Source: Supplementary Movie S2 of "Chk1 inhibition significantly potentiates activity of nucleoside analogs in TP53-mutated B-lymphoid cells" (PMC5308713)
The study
The authors combine the Chk1 kinase inhibitor SCH900776 with nucleoside analogs such as fludarabine in human B-lymphoid leukemia and lymphoma cells, and test how the cells respond.

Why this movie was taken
To watch division directly in living MEC-1 cells (TP53-mutated human chronic lymphocytic leukemia line) given 200 nM SCH900776 for 2 h, then 5 µg/ml fludarabine for 36 h before recording. Imaging is label-free coherence-controlled holographic (quantitative phase) microscopy; grey level reports cell mass density, darker being denser. There is no fluorescent marker. The opening frame shows one cell crossed by a red line, with mass density (pg/µm²) along that line plotted below; an arrow on the plot is labelled "putative metaphase plate". The closing frame is an image without the plot. Printed clock, read as minutes:seconds, 00:00 to 39:51. Scale bar 10 µm in the closing frame.

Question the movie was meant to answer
How does cell division proceed after this treatment, in appearance, mass distribution and timing?

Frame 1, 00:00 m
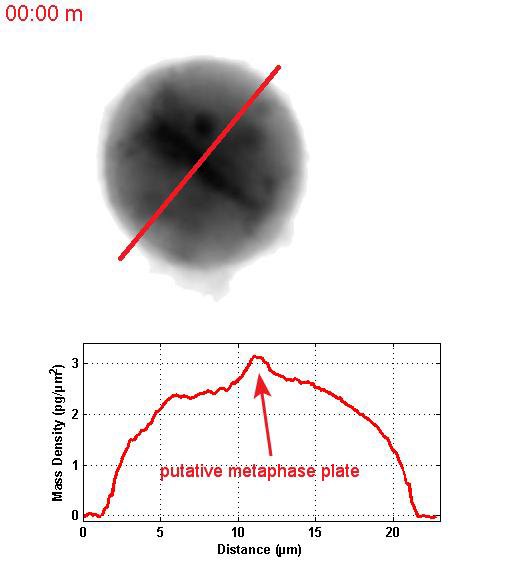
A mitotic MEC-1 cell, a human B-lymphoid leukemia cell with mutant TP53, is being followed toward division. Normally, spindle microtubules line up the replicated chromosomes at the equator, the spindle checkpoint withholds anaphase until every kinetochore is attached, and cohesin cleavage then lets the sister chromatids separate before an actomyosin ring splits the cell. Fludarabine, as its triphosphate, disturbs this upstream by blocking DNA synthesis. Stalled forks normally activate ATR and Chk1, which restrain CDK1 and keep the cell out of mitosis. With Chk1 inhibited and p53 defective, a cell may enter mitosis with under-replicated or broken DNA, and the movie tests whether it can still divide its mass and genome properly.

The cell appears to be in metaphase or late prometaphase: it has rounded to about 20 µm, and a dense band spans its middle, peaking near 3.1 pg/µm² against roughly 2.4–2.7 beside it. Condensed chromosomes are the likeliest source, though without a DNA marker the plate remains putative. A compact dense spot lies off the band, perhaps an unaligned chromosome, perhaps a dense organelle. The thin ruffle at one edge shows that the cortex is not uniformly smooth. No furrow is visible, and DNA damage cannot be read from mass alone.

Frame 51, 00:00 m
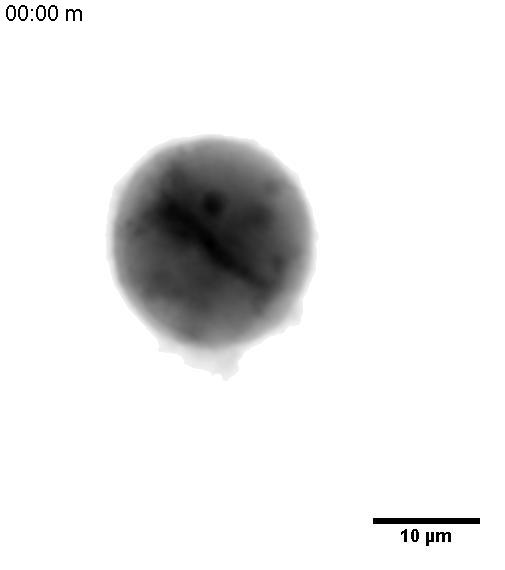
The cell has not moved on: the clock still reads 00:00, so this is the same mitotic state, now seen without the measuring line. The chromosomes, if that is what the dense band is, form one continuous plate about 13 µm long across the 19 µm cell, broader at one end and tapering toward the other. No gap splits it lengthwise, so the sister chromatids have not visibly separated, and the cortex shows no furrow. Seen edge-on, such a plate implies a spindle lying perpendicular to it, so anaphase should move mass toward the two faces of the band and a furrow should form in its plane.

The compact spot, about 2 µm wide, sits some 3 µm off one face. If it is a chromosome with unattached kinetochores, the spindle checkpoint would probably be delaying anaphase; a lipid droplet or other dense organelle would impose no such delay. One time point cannot separate these.

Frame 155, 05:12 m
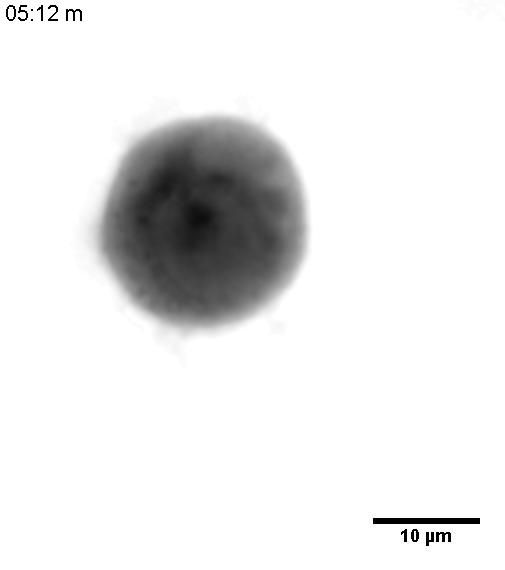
The mitotic cell has not begun to divide, but its chromosomes no longer appear as an edge-on plate. The putative plate stays recognisable until about 02:36, shortens to a compact core in its own middle by 03:12, briefly sharpens again as a short oblique band near 03:48, then fades into broad density around that core by 04:18–05:12. The cell remains round at about 19 µm, with no elongation, furrow or two separating chromosome masses.

The likeliest cause is rotation of the cell, or of its spindle and contents, rocking back once on the way. A body on one face of the plate drifts toward the centre, while smaller bodies beyond the other face approach the edge. Such rolling would tilt the plate toward the viewer and spread its projected mass. The return at 03:48 argues against anaphase along the viewing axis, which would not reverse; chromosomes scattering from a failing plate remain possible.

The first spot stays beside the plate throughout, separate from the core. Several similar bodies on both sides make a lone unaligned chromosome a weaker explanation for it; organelles are plausible. Fine, changing protrusions show an active cell surface.

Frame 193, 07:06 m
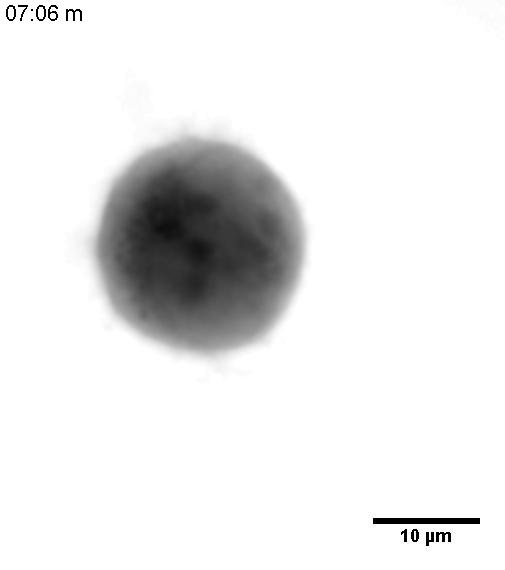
The cell is still in mitosis without visible anaphase, and its dense material has gathered again into a crooked, branched band. By 05:54–06:06 the compact core has become continuous with density on either side, and at 07:06 this irregular structure still spans roughly 12 µm, close to the length of the original plate, though softer and clumpier. The simplest reading is that continued rolling has brought a tilted plate partly back toward edge-on. Its return weakens the idea that the chromosomes had dispersed for good or separated along the viewing axis.

The uneven outline could mean loosely aligned chromosomes, which might keep the spindle checkpoint active, but overlapping organelles or a tilted normal plate would look similar. The core joining the band fits its origin as the middle of the plate rather than a separate organelle.

One flank flattens briefly and rounds up again, while fine protrusions appear and vanish. The cell stays about 20 µm across, with neither polar elongation nor a furrow.

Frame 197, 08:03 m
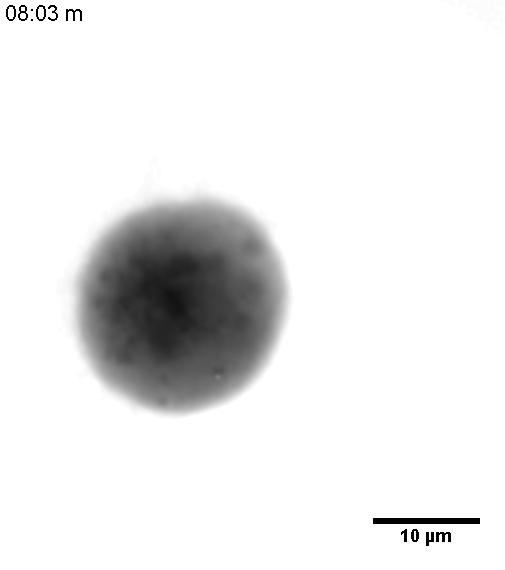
The cell is still held before visible anaphase, and its dense material has changed from a crooked, clumpy band into one broad, ragged mass about 10 µm across, densest near the middle. The cell's interior changes little from 07:06 to 07:12. The rearrangement then falls in an unrecorded gap of about 50 s, so its path cannot be followed. The cell also sits about 3 µm away at 07:12 and nearly 8 µm further on after the gap; the first jump comes without any change of shape, so recentring of the view is likelier than movement of the cell. Further rolling, tilting the putative plate toward the viewer so its clumps overlap, is the likeliest cause of the new pattern. Chromosomes shifting on the spindle could look similar.

Small dense bodies near the cell edge, probably vesicles or droplets, stand apart from the main mass, though a focus change may have made them clearer. The fringe of protrusions has thinned along the lower edge, and the cell remains about 20 µm across with no furrow.

Eight minutes without anaphase is not by itself abnormal: HeLa cells in one study took about 21 minutes from metaphase to anaphase (PMC6395754). The untreated MEC-1 cell in the companion movie elongates within four minutes of the start of its recording, but neither cell was seen entering metaphase, so no checkpoint delay or drug effect can be read from this.

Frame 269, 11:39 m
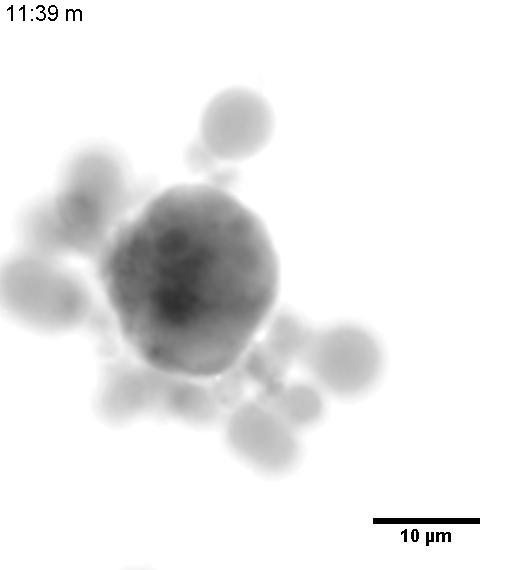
The cell now blebs violently over its whole surface before any visible anaphase, most likely because it is dying by apoptosis directly from mitosis. A first bleb emerges by 08:27, blebs stand on most sides by 09:15, and they become rounded lobes up to about 7 µm wide, some on narrow necks or apparently separate. The main body shrinks from nearly 20 µm to about 16 by 18 µm. In apoptosis, caspase-cleaved ROCK1 drives myosin contraction and blebbing (PMC8087448), and internal pressure pushes membrane off the actin cortex. The blebs' low density suggests mostly cytoplasm, although dense granular material bulges from one flank at 10:27.

Anaphase blebs are usually smaller and mainly polar (PMC8065111); here they cover the cell, with no furrow or elongation. The main body pales and loses about two fifths of its projected mass, yet cell and blebs together keep nearly all of theirs, within about 3%. The mass has therefore moved into blebs rather than leaked away, which argues against lytic death so far. The putative chromosomes remain as a central, clumped mass, without clear segregation.

The rearrangement before 08:03, earlier attributed to rolling, may have been early death. Mitotic catastrophe from under-replicated DNA fits, but neither caspase activity nor DNA damage is shown.

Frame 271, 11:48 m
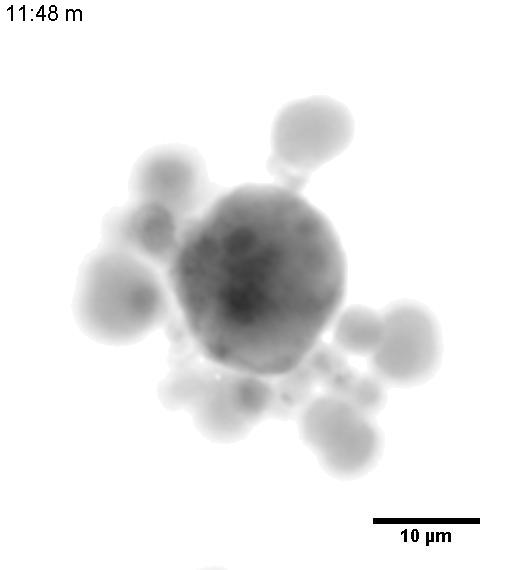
The blebbing cell's main body barely changes over these nine seconds, while its lobes keep deforming. The body stays about 16 by 18 µm and its clumped central mass keeps its pattern, so no chromosome segregation is under way. The projected mass of body and lobes together also holds within about 1%, which argues against rupture or substantial leakage.

The uppermost lobe turns from round to oval, and a lobe on the opposite side now looks two-lobed. None clearly retracts, as a bleb would if actin and myosin were rebuilding its cortex, though nine seconds is too short to rule that out. The lobes stay clustered around the body, so some apparently separate ones may still be tethered.

Several lobes now show compact denser bodies of roughly 3–4 µm, partly because focus seems sharper. These could be organelles, chromatin fragments or overlapping blebs; apoptotic blebs can package both organelles and chromatin. The whole-field shift looks like recentring.

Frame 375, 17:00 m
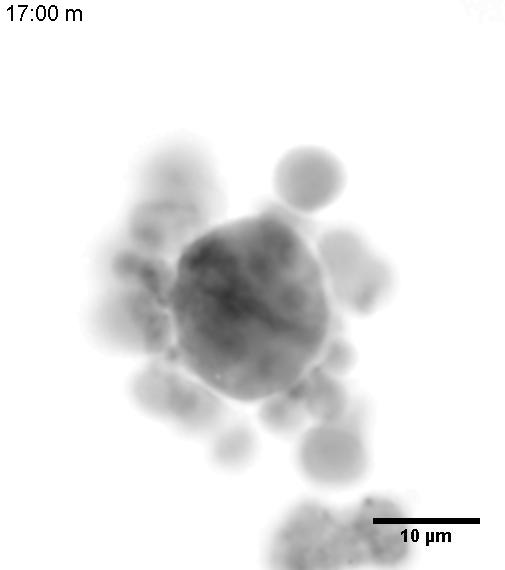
The cell is still blebbing vigorously, so its cortex remains active more than eight minutes after the first blebs. Large lobes are replaced or reshaped within about 50 s, including the 7 µm lobe beside the body, which is no longer recognisable by 13:30. Such turnover probably needs ATP, myosin contraction and a largely intact membrane, which again weakens lytic death. Early apoptosis can look the same.

The main body narrows only slightly, to about 15 by 17 µm. A dense mass flares up at one flank within about 12 s around 13:30, is gone by 14:06, and a second forms farther along the same flank from about 14:24 to 16:00. It then vanishes from the body within six seconds as a dense lobe appears just outside at 16:06. That last step looks like granular contents being pushed into a bleb; for the earlier ones, a lobe sliding across the body and adding its mass in projection would do equally well. Such quick reversal does not suit condensing chromatin.

A narrow oblique dense band persists from about 14:12. It could be chromosomes seen partly edge-on, or a surface fold. No furrow or paired chromosome masses are visible.

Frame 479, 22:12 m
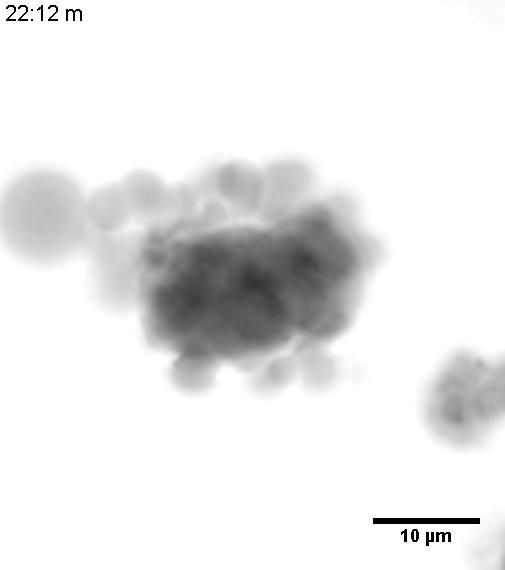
The cell's blebbing now deforms its main body as well as its fringe, and a first partition appears. An intensely dense clump forms at one edge within about 12 s around 18:36, beside a granular lobe, as though a loaded bleb had been pulled back in, though overlap could add the same projected mass. The body then narrows to about 12 by 16 µm and darkens, before broadening and paling by 21:18. Alternating contraction of different cortical regions could drive this, with rolling contributing.

At 21:24 the broad body carries a dense patch toward each end and a notch on one side; by 21:30 a curved dense line crosses between the patches to meet that notch. The body then blurs, and by 22:12 it is about 20 by 13 µm, with shallow notches marking off a smaller end. An off-centre cleavage furrow is possible, but so is a large lobe folded against the body. The two patches could be separated chromatin, but they are unequal in shape and brief, so they do not establish segregation.

One smooth lobe, about 8 µm across, stays spherical from 18:42 and stands clear of the body at 20:30, so it has probably sealed off without a contractile cortex. The thin bent band, last clear at about 18:54, looks more like a surface fold than a plate.

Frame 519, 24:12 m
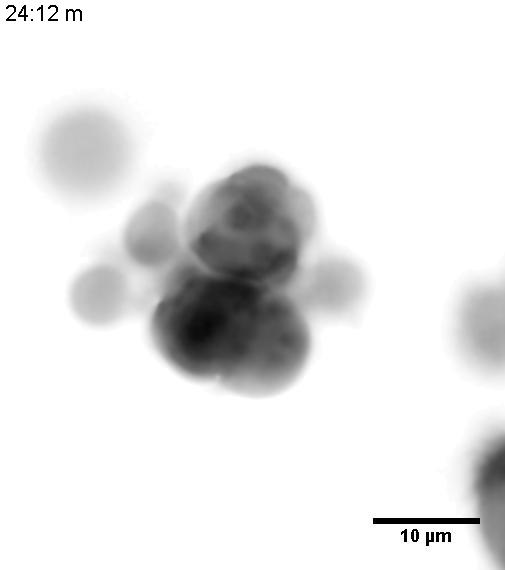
The cell is now splitting into several rounded bodies, which suits apoptotic fragmentation or a badly disordered cytokinesis better than a clean division into two daughters. The notches at 22:12 proved to be a real constriction: it deepens by 22:30–22:54, and by 23:54 a sharp boundary separates a paler body about 10 µm wide from a denser one. By 24:12 the denser part is itself cleft into a very dense lobe and a paler one. An actomyosin ring could have made the first cleft, but multiple unequal lobes fit disordered cortical contraction better. Whether cytoplasm still connects them cannot be seen.

Mass is shared unevenly. Both halves hold dense material at 22:54, but most lies in one by 23:30, through inflow, compaction or overlap. The paler body keeps a dense crescent at its base and a compact central spot, possibly chromatin fragments or organelles, so chromosome material could be in both.

The granular fringe has largely gone and outlines are smooth, suggesting that fine blebbing has slowed, although focus is also sharper. The detached 8 µm sphere has drifted clear, supporting sealing; it carries only about 5% of the cell's starting projected mass.

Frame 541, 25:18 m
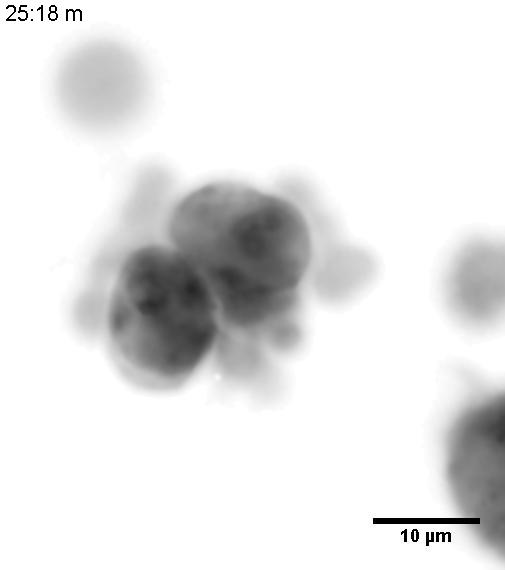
The cell is driving its contents through a narrow waist into a swelling lobe, so the three-lobed shape at 24:12 has resolved into two main bodies. The paler lobe first swells to about 10 µm by 24:30 while the dense lobe beside it narrows. Dense material then appears at the lobe's mouth by 24:42 and spreads inside by 25:06; at 25:18 it fills most of a 10 by 13 µm body, leaving only a pale rim. Cortical contraction squeezing the dense lobe into a weakly supported bleb fits this order, though the dense lobe sliding over the pale one could contribute.

If this is flow, cytoplasm was still continuous there and myosin still active. The two bodies now hold roughly similar projected mass, which keeps a disordered cytokinesis plausible beside fragmentation, although similar shape swings occur in dying cells. A cleft separates the bodies, but a bridge could remain. Each holds dense clumps, and without a DNA marker these cannot be called segregated chromosomes. Small blebs continue near the waist.

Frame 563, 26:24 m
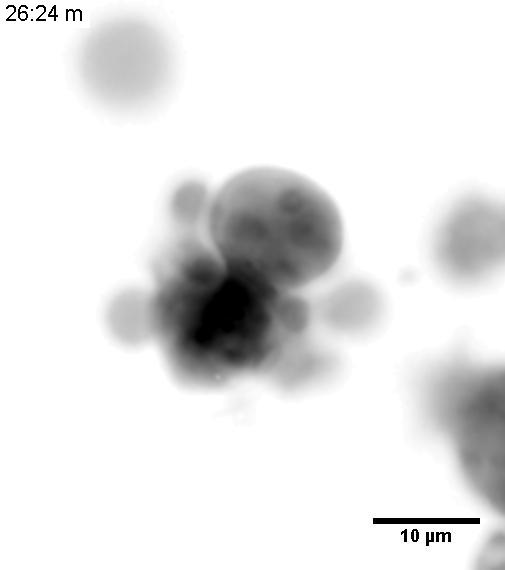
The recently filled body is contracting into a compact, very dense mass, so the fairly even partition at 25:18 did not last. Its contents first gather along the flank facing the other body, clearly by 25:54. The cleft blurs there by 26:06, and within 12 seconds after 26:12 a core about 7 by 10 µm becomes the darkest material in this interval. Myosin contraction probably drives this, but the body's softened outline suggests it has also moved in depth, stacking lobes and adding their projected mass. Dense material in the waist at 26:12 merges with this core, perhaps flowing through a still-open connection.

The other body becomes a smooth, paler sphere about 12 µm wide, holding several 2–3 µm spots, possibly organelles or chromatin fragments. In other cells, unstable polar contractility during cytokinesis makes cytoplasm surge between future daughters; dying cells can do similarly. Such lopsided compaction favours disordered contraction over orderly cytokinesis, without proving death.

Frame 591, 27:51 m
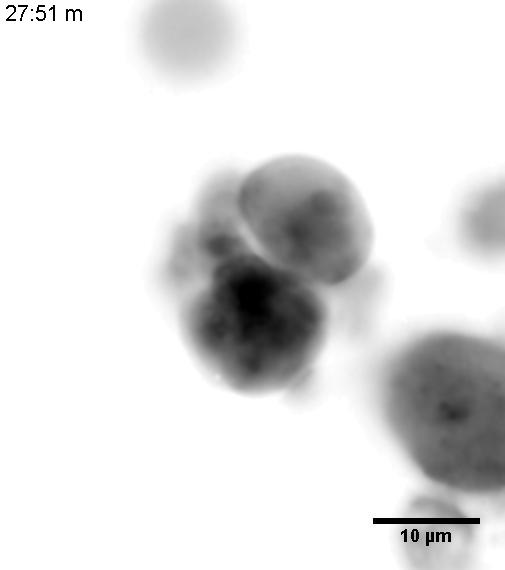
The two bodies show no sign of exchanging contents on a large scale, and the dense one has relaxed after its squeeze and is starting to darken again. Its core is most compact at about 26:36–26:42, loosens into separate clumps by 26:54, and is weakest at about 27:27–27:39, when the body looks lobed. By 27:51 the body is a rounder mass about 13 µm wide, with its densest material beside the other body and already blackening. Weakening and renewed myosin contraction, or stacked lobes sliding apart and back, could explain this. The lopsided compaction I stressed at 26:24 was therefore transient, and is weaker evidence against cytokinesis.

The paler body stays about 12 µm wide, so the loosening did not visibly inflate it. Compared with 25:54, the dense body's outline holds at least a third more projected mass while its partner's has barely fallen, so most of the gain probably came from blebs drawn in or lying over it. A distinct cleft now follows most of their contact, consistent with closed or narrowed continuity, though a thin bridge could be hidden. The paler body's scattered spots gather into a diffuse central clump, perhaps chromatin or organelles. Similar sizes but unequal density leave abnormal division and fragmentation both open. Small blebs still shift along the dense body's flank, so surface activity persists.

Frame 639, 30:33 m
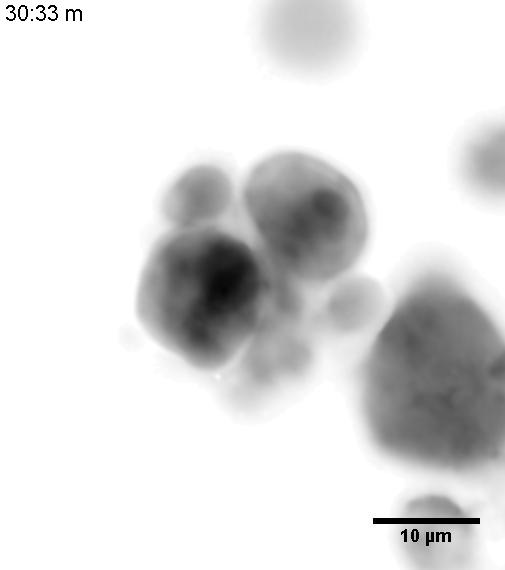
The dense body is still contracting in bouts, so the relaxation I described at 27:51 was one phase of a recurring cycle. Its core is very dense at 28:15, the body spreads sideways and pales from 28:39 to 29:45, then a round core about 6 µm wide darkens again by 30:09 and broadens by 30:33. Myosin-driven squeezing and release of the cortex could explain this, although rolling, which stacks lobes along the viewing axis, would also raise projected mass.

The paler body stays about 12 µm wide without a matching gain or loss, so large-scale exchange between the two has probably stopped. They are now more clearly parted along one side of the waist, but a lobe in the other side could hide a bridge.

From 28:39 a cluster of rounded lobes appears around the waist, two of them persisting as 5–6 µm spheres. Such multiple unequal bodies favour fragmentation, though cytokinesis with heavy blebbing remains possible. The neighbouring cell changes shape without blebbing, so this breakdown is not shared across the field.

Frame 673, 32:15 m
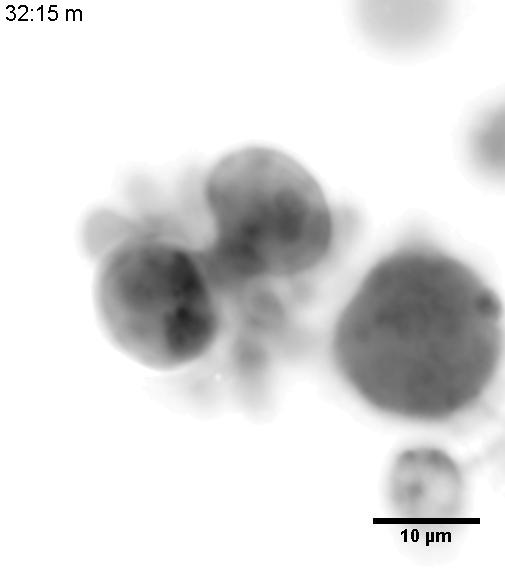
The two bodies still appear to be joined, so the separation I inferred at 30:33 was probably incomplete. As the lobes around the waist shift, a dense neck roughly 3–4 µm thick appears between them, and by 32:15 the paler body bends into a kidney shape that tapers into it. A cytoplasmic bridge fits this best, although a bleb lying across the gap could look similar.

The dense body's contents keep reshaping: a 9 µm band at 31:03 compacts to a core by 31:27, enlarges through 31:57, then becomes two clumps along the flank facing its partner. Cortical squeezing or rolling could do this. The paler body also holds dense material near the neck. In normal anaphase chromosomes move away from the furrow, so chromatin here could be lagging or bridging, as under-replicated DNA can cause, but mass alone cannot identify it.

The two rounded lobes I treated as persistent deform and lose their outlines within about a minute, more like active blebs than sealed fragments.

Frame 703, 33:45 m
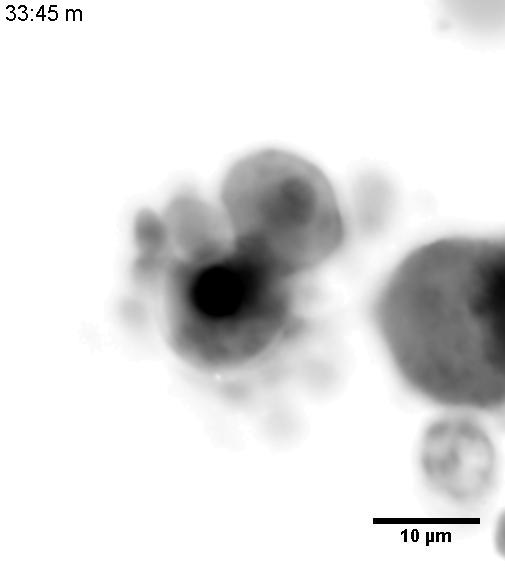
The two bodies draw together and pass through another round of compaction, this time centred on the waist, so the join I inferred at 32:15 still looks plausible. The gap closes between 32:27 and 32:45 as dense material fills the waist. By 33:03 it forms two foci, one in the waist and one inside the dense body. The waist focus fades from 33:27, while the other becomes a round core about 5 µm wide by 33:45. Contraction at the waist could be pushing contents back into the dense body, though stacked lobes would add mass similarly. The core's even blackness may be display clipping or a phase error, so its density cannot be read as chromatin collapse.

The paler body's scattered material gathers into one clump about 4 µm wide, away from the waist. One main clump per body could mean unequal chromosome segregation or condensing apoptotic chromatin. New 3–6 µm lobes beside the waist show that blebbing continues.

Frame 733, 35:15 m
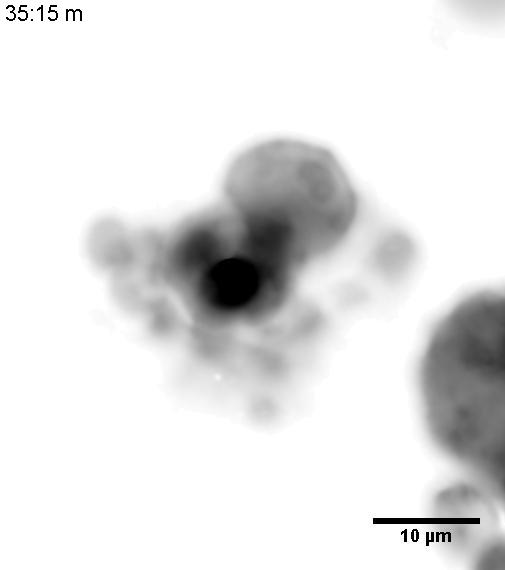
The dense body goes through another cycle of release and squeeze, so its cortex is probably still powered by myosin. Its black core softens by 34:03 into a textured clump that stays near the waist while the surrounding body spreads to about 12 µm. The body turns lobed by 35:03, then within 12 seconds draws in around a black, 5 µm core. Such rapid reversal argues against permanent chromatin collapse. Compactions have recurred about every one and a half to two minutes since 26:42, which resembles the cortical oscillations known from cells with poorly balanced contractility, although stacking lobes could mimic them.

A sharp dense line crosses the waist from 34:03, perhaps a folded or constricted membrane at a neck about 3 µm wide. At 35:15 dense material appears in the paler body's base just as its partner contracts, as inflow through an open neck or overlap would produce. The paler body stays about 12 µm wide, and its central clump becomes a fainter, rimmed oval, which could be a vesicle or chromatin. Fresh surrounding blebs show no settling into two daughters.

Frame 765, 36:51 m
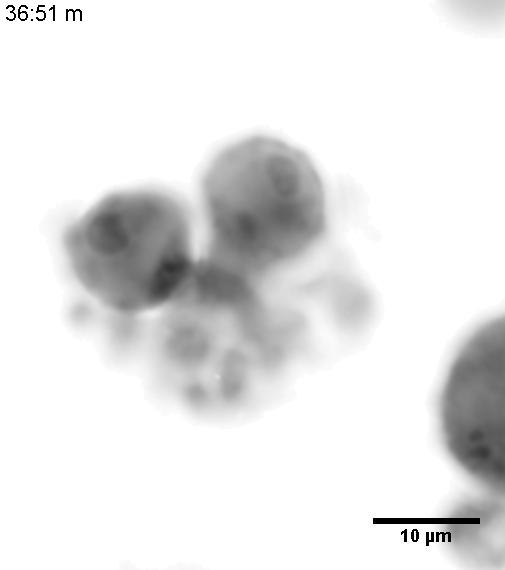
The dense body has released its squeeze and rounded up, so the pair now looks more like two daughters than at any earlier point. Its black core holds through 35:27 and then shrinks beside the waist, while a rounder clump already lying next to it on the far side darkens by 35:39–35:51. Both then fade while the body swings away from its partner and becomes a smooth sphere 11–12 µm wide, nearly matching the other. Relaxing cortical myosin fits this, but the swing suggests that unstacking of overlapped lobes contributed much of the paling.

Dense material in the paler body's base fades as the core loosens, as backflow or lost overlap would produce, leaving a small spot. From 36:39 a deep cleft separates the bodies, while a 5 µm lobe at their pinched junction could hide a bridge. With little overlap left, the two bodies carry nearly equal projected mass, each about a quarter of what the cell held at the start; the rest lies in the junction and blebs.

Each body holds an oval 3–4 µm across away from the waist, perhaps chromatin or a vacuole. My 35:15 view that the cell was not settling into two daughters needs softening, though surrounding blebs keep fragmentation possible.

